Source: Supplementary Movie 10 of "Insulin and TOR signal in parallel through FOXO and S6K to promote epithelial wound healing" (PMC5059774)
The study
The authors use a laser to destroy one or a few cells in the epidermis of living, anaesthetised early third-instar Drosophila larvae, film the wound, and test what insulin and TOR signalling do in it.

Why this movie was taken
It compares two larvae, both kept for 21 h on food with 20 µM rapamycin, a TORC1 inhibitor. Left panel (A): larva with the markers only (e22c-Gal4, UAS-Src-GFP, UAS-DsRed2-Nuc/+). Right panel (B): larva that also expresses constitutively active S6 kinase (S6K-CA; S6K is normally activated by TORC1) in the epidermis. In both, Src-GFP (green) marks epidermal cell membranes and DsRed2-Nuc (red) marks nuclei. The wounds are probably single-cell, as in most of the study; the caption does not say. Each frame is a confocal projection of 57 planes 0.28 µm apart. The printed clock runs from -10 min to 160 min, with negative times before wounding. Scale bars 20 µm. A completely black panel simply has no image.

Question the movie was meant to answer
In rapamycin-fed larvae, how does the wound change over time with and without active S6K in the epidermis?

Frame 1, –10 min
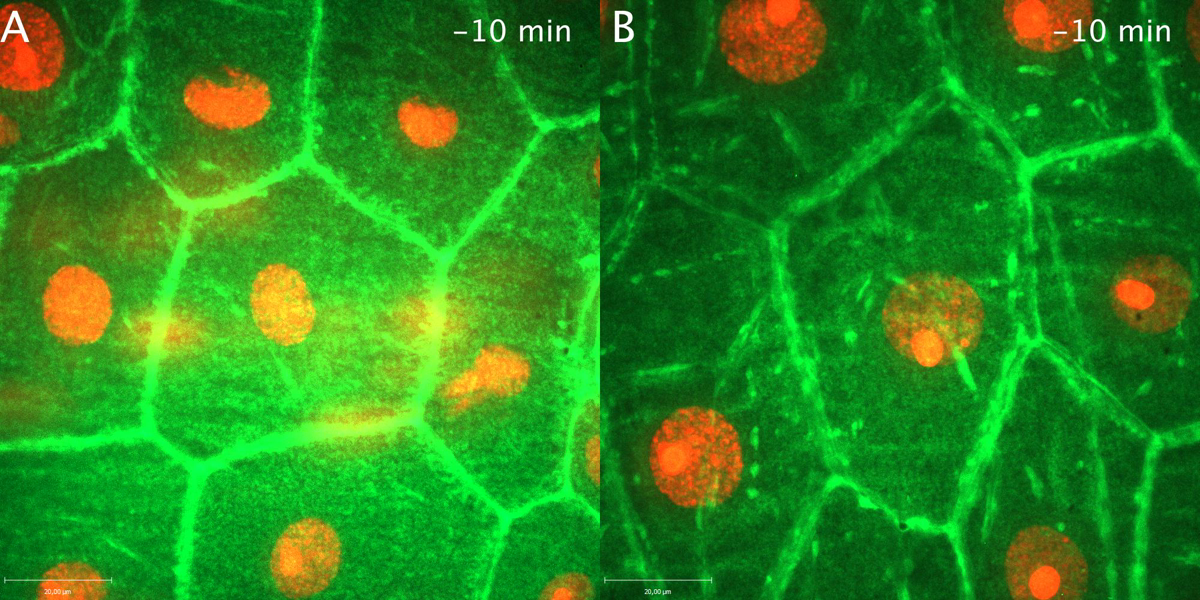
The larval epidermis is a single layer of large, flat, polyploid cells that underlies and secretes the cuticle. These cells do not divide at this stage, so a lost cell has to be covered by its neighbours. In other work on this tissue, the neighbours assemble an actomyosin cable along the wound edge and extend lamellipodia, spreading and pulling inward until the gap closes [PMC6352908]. Insulin/TOR signalling supports this repair. Rapamycin blocks TORC1 and so should leave S6K poorly activated; S6K-CA tests whether restoring this one branch is enough to improve closure.

Ten minutes before wounding, both epithelia are intact. Src-GFP outlines continuous polygonal borders meeting at vertices, and the central cell in each larva is whole, with a single DsRed2-Nuc-labelled nucleus and a full ring of neighbours.

The two tissues already differ. Nuclei in the S6K-CA larva are rounder and mostly wider, about 15–19 µm across; control nuclei are narrower, often 10–15 µm, and several are oval or indented. Most S6K-CA nuclei also hold a bright compact body, probably the nucleolus. In other Drosophila cells rapamycin shrinks nucleoli and loss of S6K reduces cell size [PMC1847425], so active S6K could contribute, but larval age, body region and image clarity could too. In this study's untreated larva such bodies become clear only during filming. S6K-CA cells also carry more short Src-GFP streaks and spots, perhaps membrane folds or vesicles. Closure should therefore be judged against each larva's own starting state.

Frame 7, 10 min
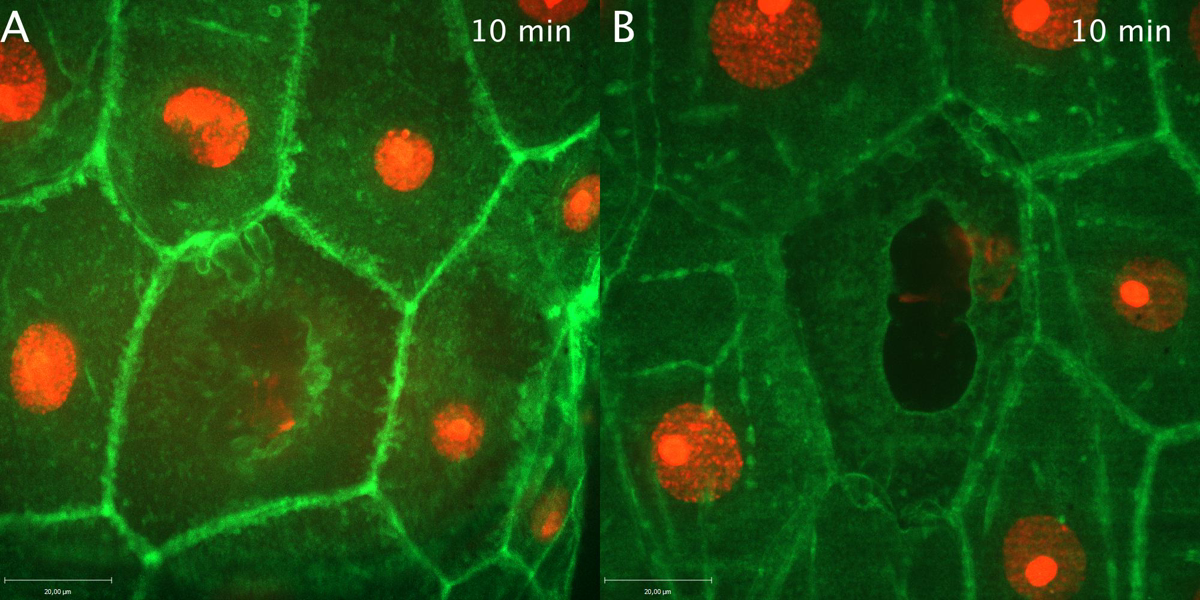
The laser has killed one cell in each larva, so these are single-cell wounds, and closure has not begun. In both, the central nucleus has collapsed into faint DsRed2-Nuc remnants. Src-GFP across the dead cell, brighter than in its neighbours before wounding, has dropped to about their level, as expected if its membranes ruptured and its contents leaked. The S6K-CA outline nearly keeps its pre-wound size. The control outline is larger, roughly 2,540 against 2,290 µm², mainly through lengthening along one axis. Neighbouring borders lengthen along that axis too, so the larva has probably stretched or shifted, perhaps with slight recoil of a tensed edge. The two wounds therefore start at about the same area.

The control's dead cell holds a ragged arc of membrane. Thin Src-GFP loops bulge into it from its border with one neighbour, either early protrusions or blebs of damaged membrane. The S6K-CA wound contains a smooth, two-lobed void, roughly 17 by 39 µm, probably a laser-made cavity or bubble within the dead cell rather than the true wound edge. Small loops appear at a few of its borders too.

Neighbouring nuclei survive and remain larger with S6K-CA. A control nucleus now also shows a bright inner body, so that feature does not separate the genotypes cleanly.

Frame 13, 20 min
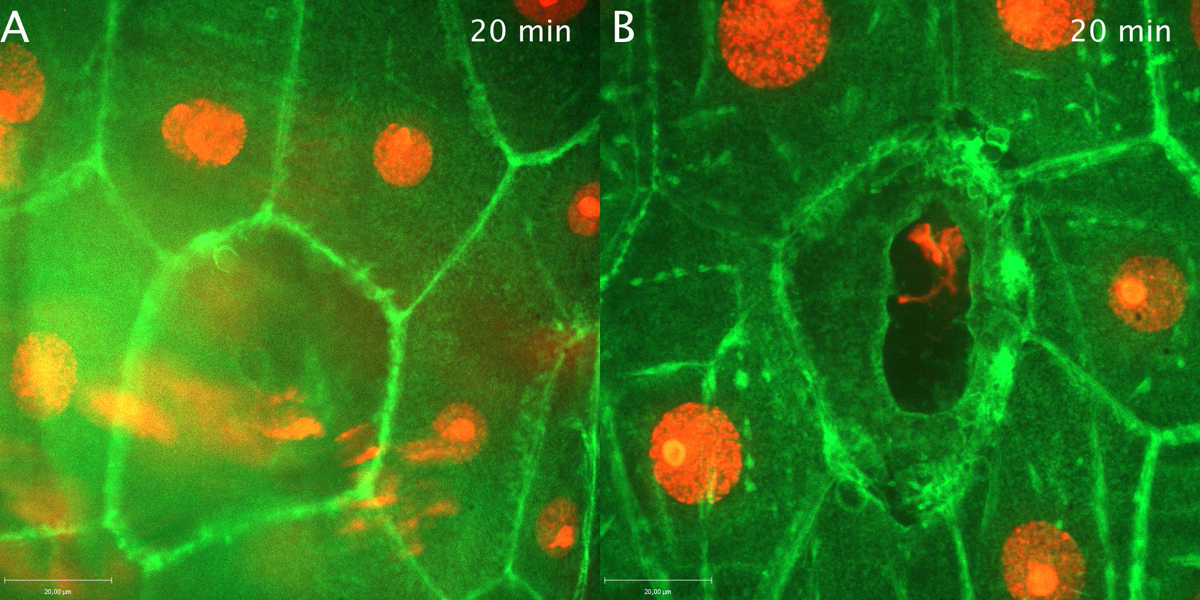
The S6K-CA epidermis has begun organising a wound edge, while the rapamycin-only control has hardly moved. Around the S6K-CA wound, the polygonal outline of the dead cell is rounding into an oval, and Src-GFP has built up along most of it. The build-up is strongest on one long side and at both ends, where foamy bands roughly 7–9 µm deep extend inward. Neighbours are probably folding and pushing membrane into the gap there, although collapsing dead-cell membrane could add to it. Actin and myosin are unlabelled, so a cable can only be guessed at.

The two-lobed void nearly keeps its size inside this ring, supporting its reading as a cavity. Tangled DsRed2-Nuc remnants now lie within it.

In the control, the wound keeps almost its whole area and the borders bow only slightly. Most of the earlier loops have gone, but one remains as a small closed loop on the same border. It could be a protrusion or a trapped membrane bleb; either way the edge behind it has not advanced. The blurred, streaked signal probably reflects movement or out-of-focus material, so I would not read it as protein redistribution.

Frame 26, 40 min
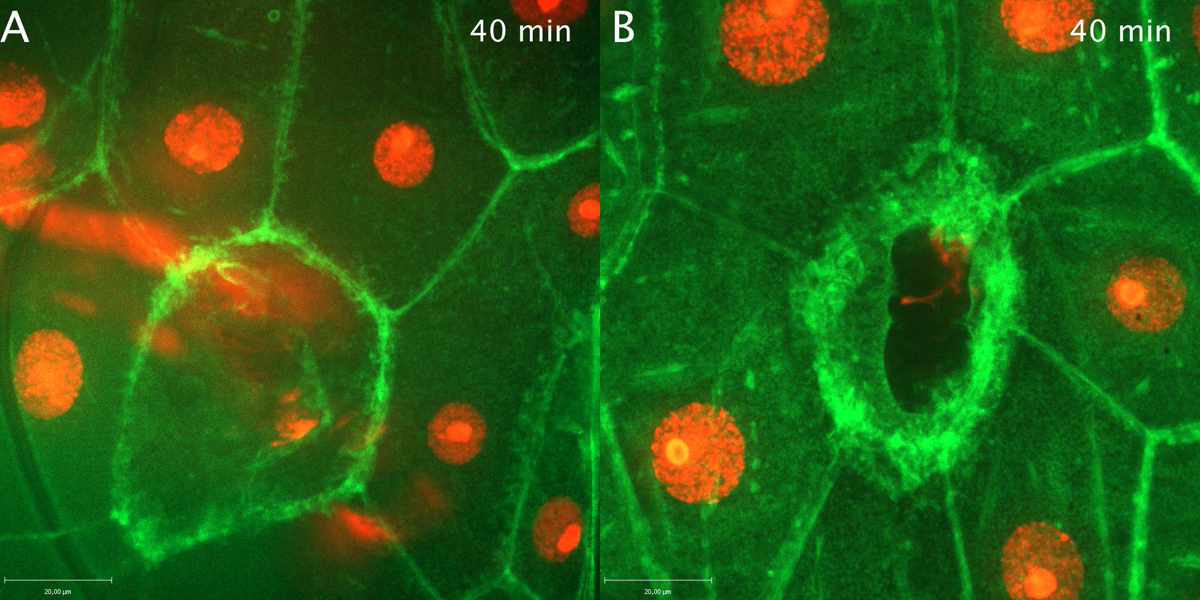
The S6K-CA epidermis has joined its patchy build-up into a complete ring and begun closing inward; the rapamycin-only epidermis is also starting to draw in its edge, but more slowly and with little membrane advance. The lagging long side of the S6K-CA wound thickened last, so a frilly Src-GFP band, roughly 8–15 µm deep, now encircles it. The outer outline has shrunk from about 48 × 76 to 43 × 65 µm, and neighbour borders still meet it, often as straight lines. Neighbours therefore seem to be advancing together, probably with folded, lamellipodium-like membrane and perhaps contractile pull. The cavity keeps most of its width, but the ring now overlaps one end and has shortened it by about 4 µm.

In the control, Src-GFP frills thicken the edge, mainly at one corner. Its vertices have moved in by 2–3 µm, enough to reduce the enclosed area by about an eighth, from roughly 2,500 to 2,170 µm². Edge activation and a slow inward pull therefore occur without S6K-CA, as expected if TORC1–S6K is not the only input. The shifting DsRed2-Nuc smears probably come from mobile material outside the epithelial plane, not epidermal nuclei.

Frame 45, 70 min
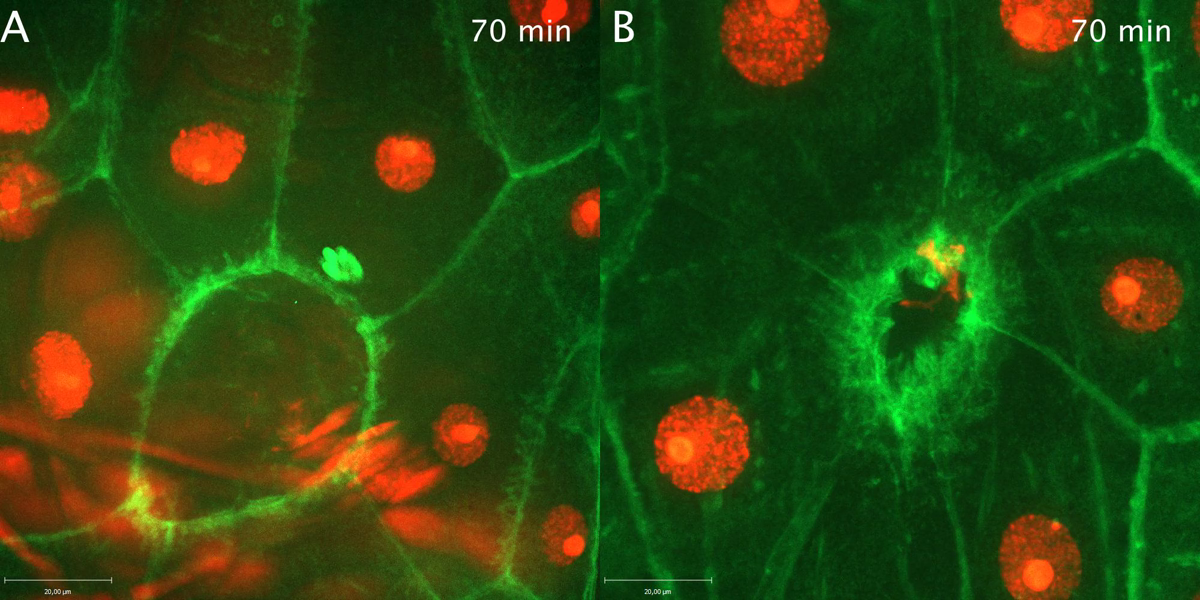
The S6K-CA epidermis is closing quickly, while the rapamycin-only control keeps up the slower inward pull it began before 40 min. The S6K-CA ring has contracted to roughly 30 × 41 µm, advancing most before 60 min. Its neighbours now overrun the cavity, which had lost only its end by 40 min: the smooth lobes have given way to a ragged gap about half as long, so the cavity is being filled, squeezed or covered. Hair-like Src-GFP strands radiate outward from the ring into the neighbours, probably membrane folds gathered as a contracting edge shortens. DsRed2-Nuc remnants are concentrated at one end, overlapping Src-GFP. A projection cannot show whether neighbours have engulfed them, although another movie of this study does report neighbours engulfing such remnants.

In the control, corners smooth into a rounded outline, which shrinks from about 51 × 61 to 46 × 51 µm. Most vertices move in by about 4–5 µm and nearby nuclei shift slightly toward the wound, suggesting edge tension, perhaps actomyosin. The loss of about 17 µm² per minute matches that between 20 and 40 min, so this is a steady pull. A compact, lobed Src-GFP body about 8 µm across has appeared just outside the edge, perhaps a clump of shed or engulfed membrane. Rapamycin has slowed closure rather than abolished it, and active S6K goes with a much faster response.

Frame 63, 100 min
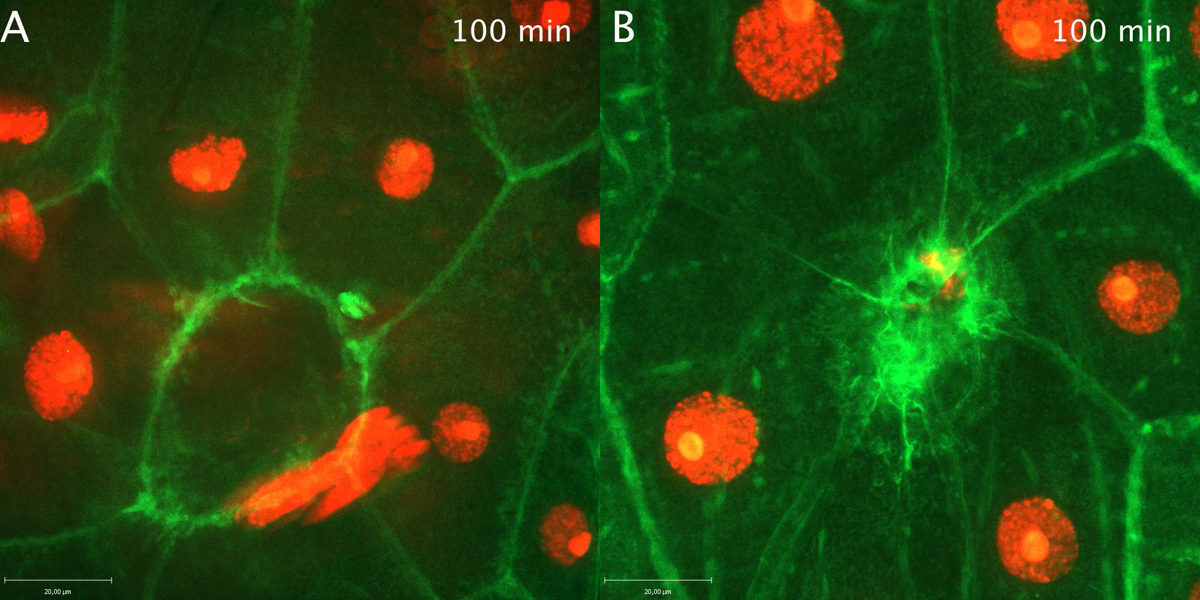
The S6K-CA epidermis has almost closed its wound, while the rapamycin-only epidermis has nearly stopped pulling in around a largely open one. S6K-CA neighbours sealed the gap directionally: the end opposite the DsRed2-Nuc remnants filled first, so that by 90 min only a pocket beside the debris stayed open, now a few micrometres wide. Debris may slow the last membranes from meeting, though this is a guess; in this study's untreated single-cell wound the last dark pocket also lies beside the debris. The ring has become a dense Src-GFP plug, roughly 20 × 27 µm, with neighbour borders converging on it and distinct strands radiating outward. Its membrane is probably still gathered and folded, so coverage is preceding the rebuilding of ordinary cell borders.

The control outline shrinks only from about 46 × 51 to 43 × 47 µm. Its area loss is about half that of the previous 30 minutes and falls mostly before 80 min, so by 90–100 min the edge is almost stationary. Most of the edge remains a thin band with short outward hairs and one inward spike, perhaps what is left of the early loops. A small ragged Src-GFP fringe about 7 µm deep has also formed along one side, partly beneath a lobed DsRed2-Nuc mass that is probably mobile tissue. The control can therefore protrude, but only locally, without the broad membrane advance seen with S6K-CA.

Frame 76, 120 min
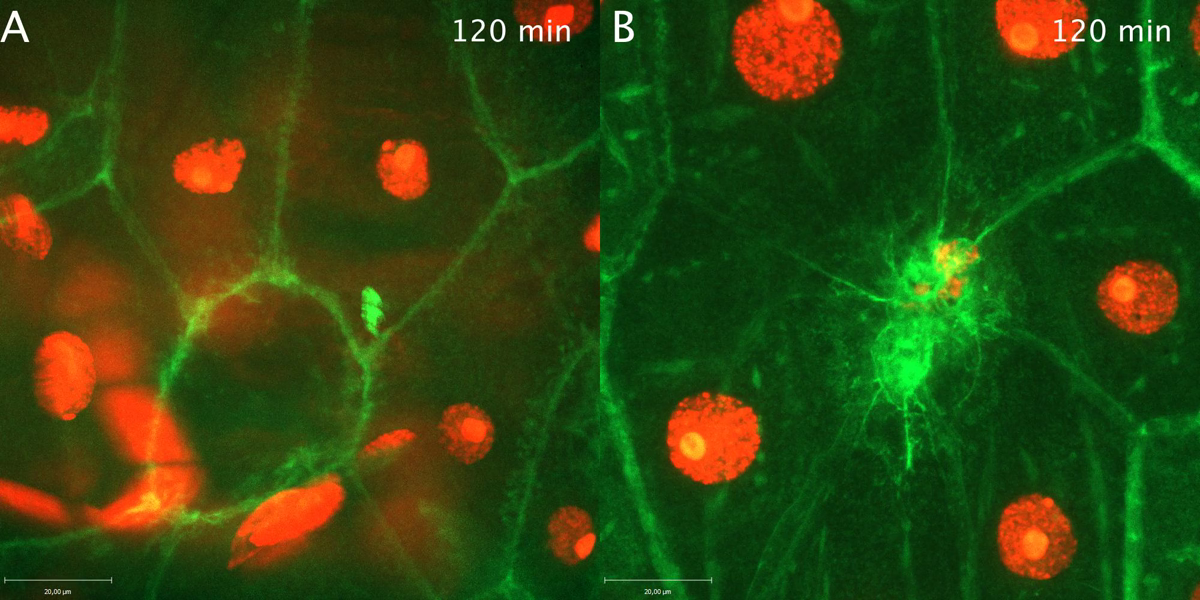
The S6K-CA epidermis has now covered its wound as far as this projection can show: the last pocket beside the DsRed2-Nuc remnants has filled with Src-GFP, leaving no clear gap. The neighbours' membranes form two dense clumps joined by a narrower waist, with strands still radiating outward, so the junction has not yet been rebuilt into ordinary straight borders. Surrounding nuclei and vertices barely move, suggesting that the large tissue movements are over and local remodelling remains. Some remnants still overlap the plug, so debris did not prevent coverage.

The rapamycin-only epidermis remains widely open, and its outline loses only about 1 µm across, continuing the near-arrest reached around 90 min. As the DsRed2-Nuc mass shifts, the ragged Src-GFP fringe on that side is plainly exposed. It still reaches about 7 µm inward, much as at 100 min, and is probably lamellipodium-like membrane. The neighbours there keep protruding membrane but do not carry their borders forward with it, and the rest of the edge makes no comparable advance. Patchy protrusion may be why closure fails to progress without active S6K.

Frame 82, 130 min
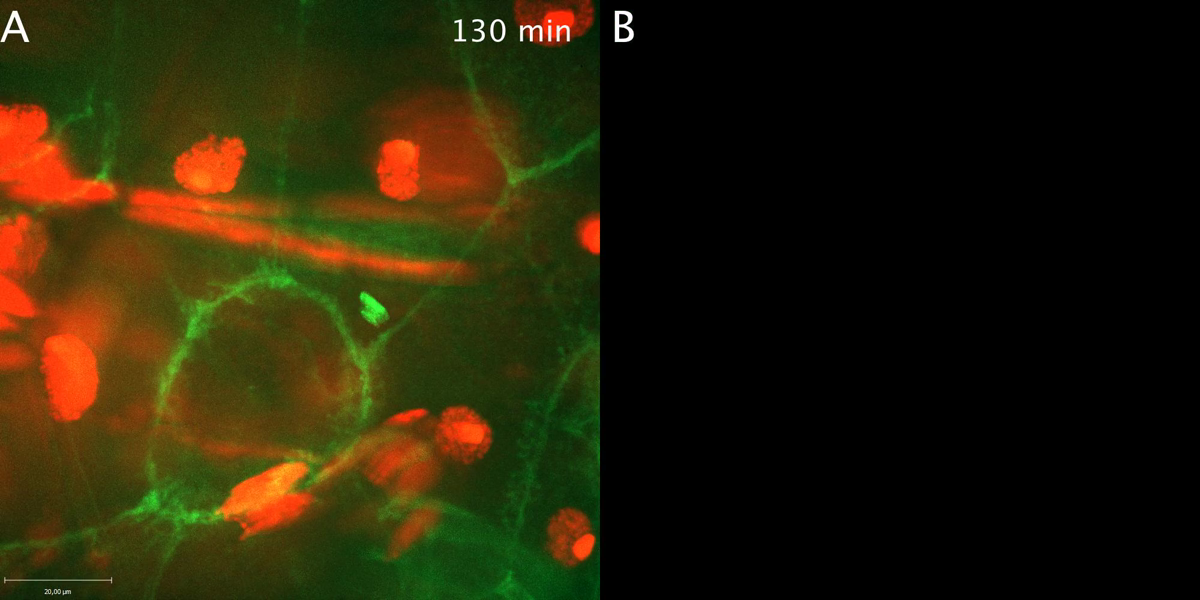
The rapamycin-only epidermis has made almost no further progress in these ten minutes. Its wound still measures roughly 40 × 44 µm, and the vertices and surrounding epidermal nuclei hold their positions, so any inward pull is now too slow to resolve over one interval. Most of the Src-GFP-lined edge stays thin and rounded and keeps its short outward hairs and small inward spike. The neighbours thus maintain an organised, probably still tensed, edge without driving it forward.

The DsRed2-Nuc blocks have left the side of the wound, exposing a thin edge there, while long, straight bands now cross the neighbours above it. Such rapid displacement again points to tissue moving outside the epithelium. Another mass lies over part of the side with the fringe, but the ragged Src-GFP strands remain visible in the same place and to about the same depth. The protrusion therefore persists and has gained no clear ground.

The S6K-CA panel has no image from here, leaving the coverage at 120 min as its last observed state.

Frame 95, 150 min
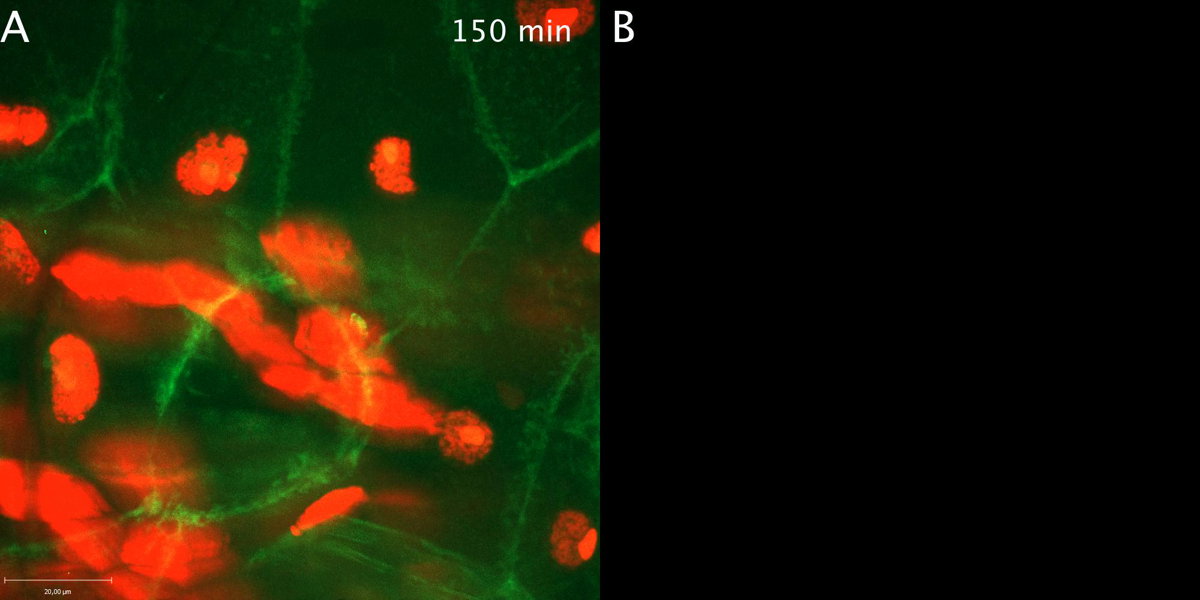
The rapamycin-only epidermis is stalled with its wound still wide open. Where its edge can be seen, the neighbours hold the same line as at 130 min, leaving a gap of about 40 × 44 µm, while the surrounding vertices and epidermal nuclei barely shift. Src-GFP still lines much of this edge, so the neighbours have kept a wound margin but are neither shortening it nor advancing it measurably.

The side with the fringe is clear of the overlying mass again, and ragged Src-GFP strands, up to about 6–7 µm deep, still border it. The protrusion has therefore lasted for tens of minutes without gaining ground. Protrusion without net advance would fit low TORC1–S6K output limiting membrane supply or contractile force, but neither is measured here.

A long chain of DsRed2-Nuc bodies now crosses the opposite edge. It is probably mobile tissue beneath the epithelium rather than neighbours' nuclei entering the gap, and it leaves small changes there unreadable. S6K-CA still has no image.

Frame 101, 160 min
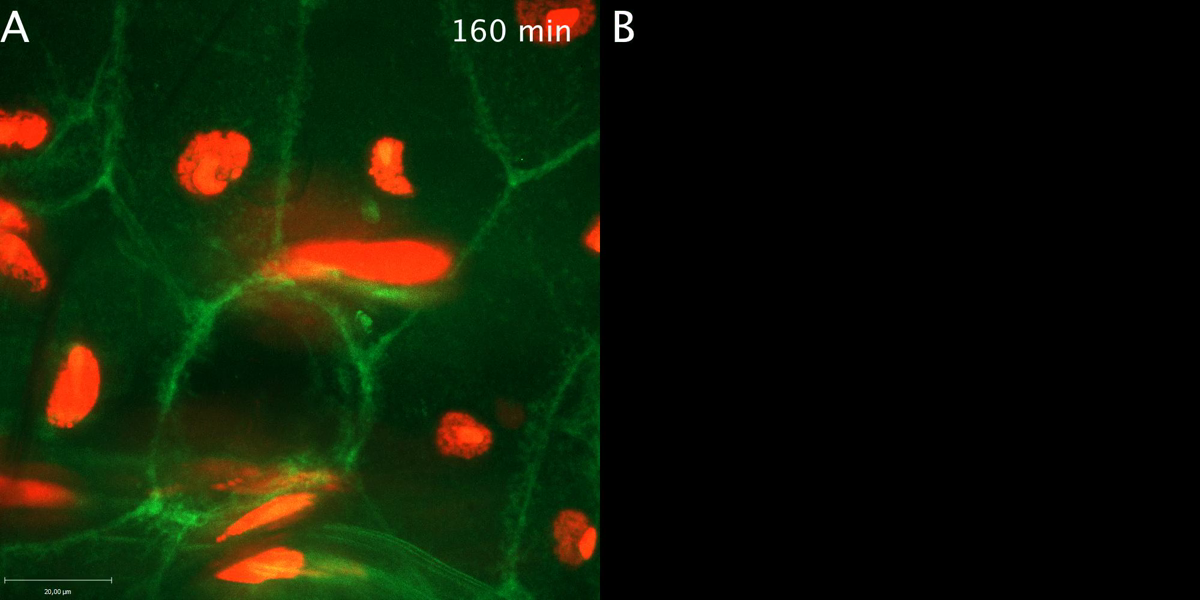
The rapamycin-only epidermis ends the recording with its wound still open and no measurable advance in the last ten minutes. The DsRed2-Nuc chain has left the edge it crossed while nearby epidermal nuclei and vertices held their places, again pointing to mobile tissue outside the epithelium. The exposed edge shows no hidden advance: neighbours form a rounded Src-GFP arc, with their borders still joining it. Faint strands lie a few micrometres inside one side, perhaps thin protrusions. The opposite fringe is partly obscured again.

At about 40 × 44 µm, the gap keeps a little over half of its early area. Neighbours probably retain some edge tension and protrusive activity, but too little to close it. The S6K-CA epidermis covered a gap at least as large by 120 min, consistent with active S6K bypassing much of the TORC1 block, perhaps through stronger membrane advance and contraction. This is one larva per condition, without an untreated control, so the extent of rescue remains open.

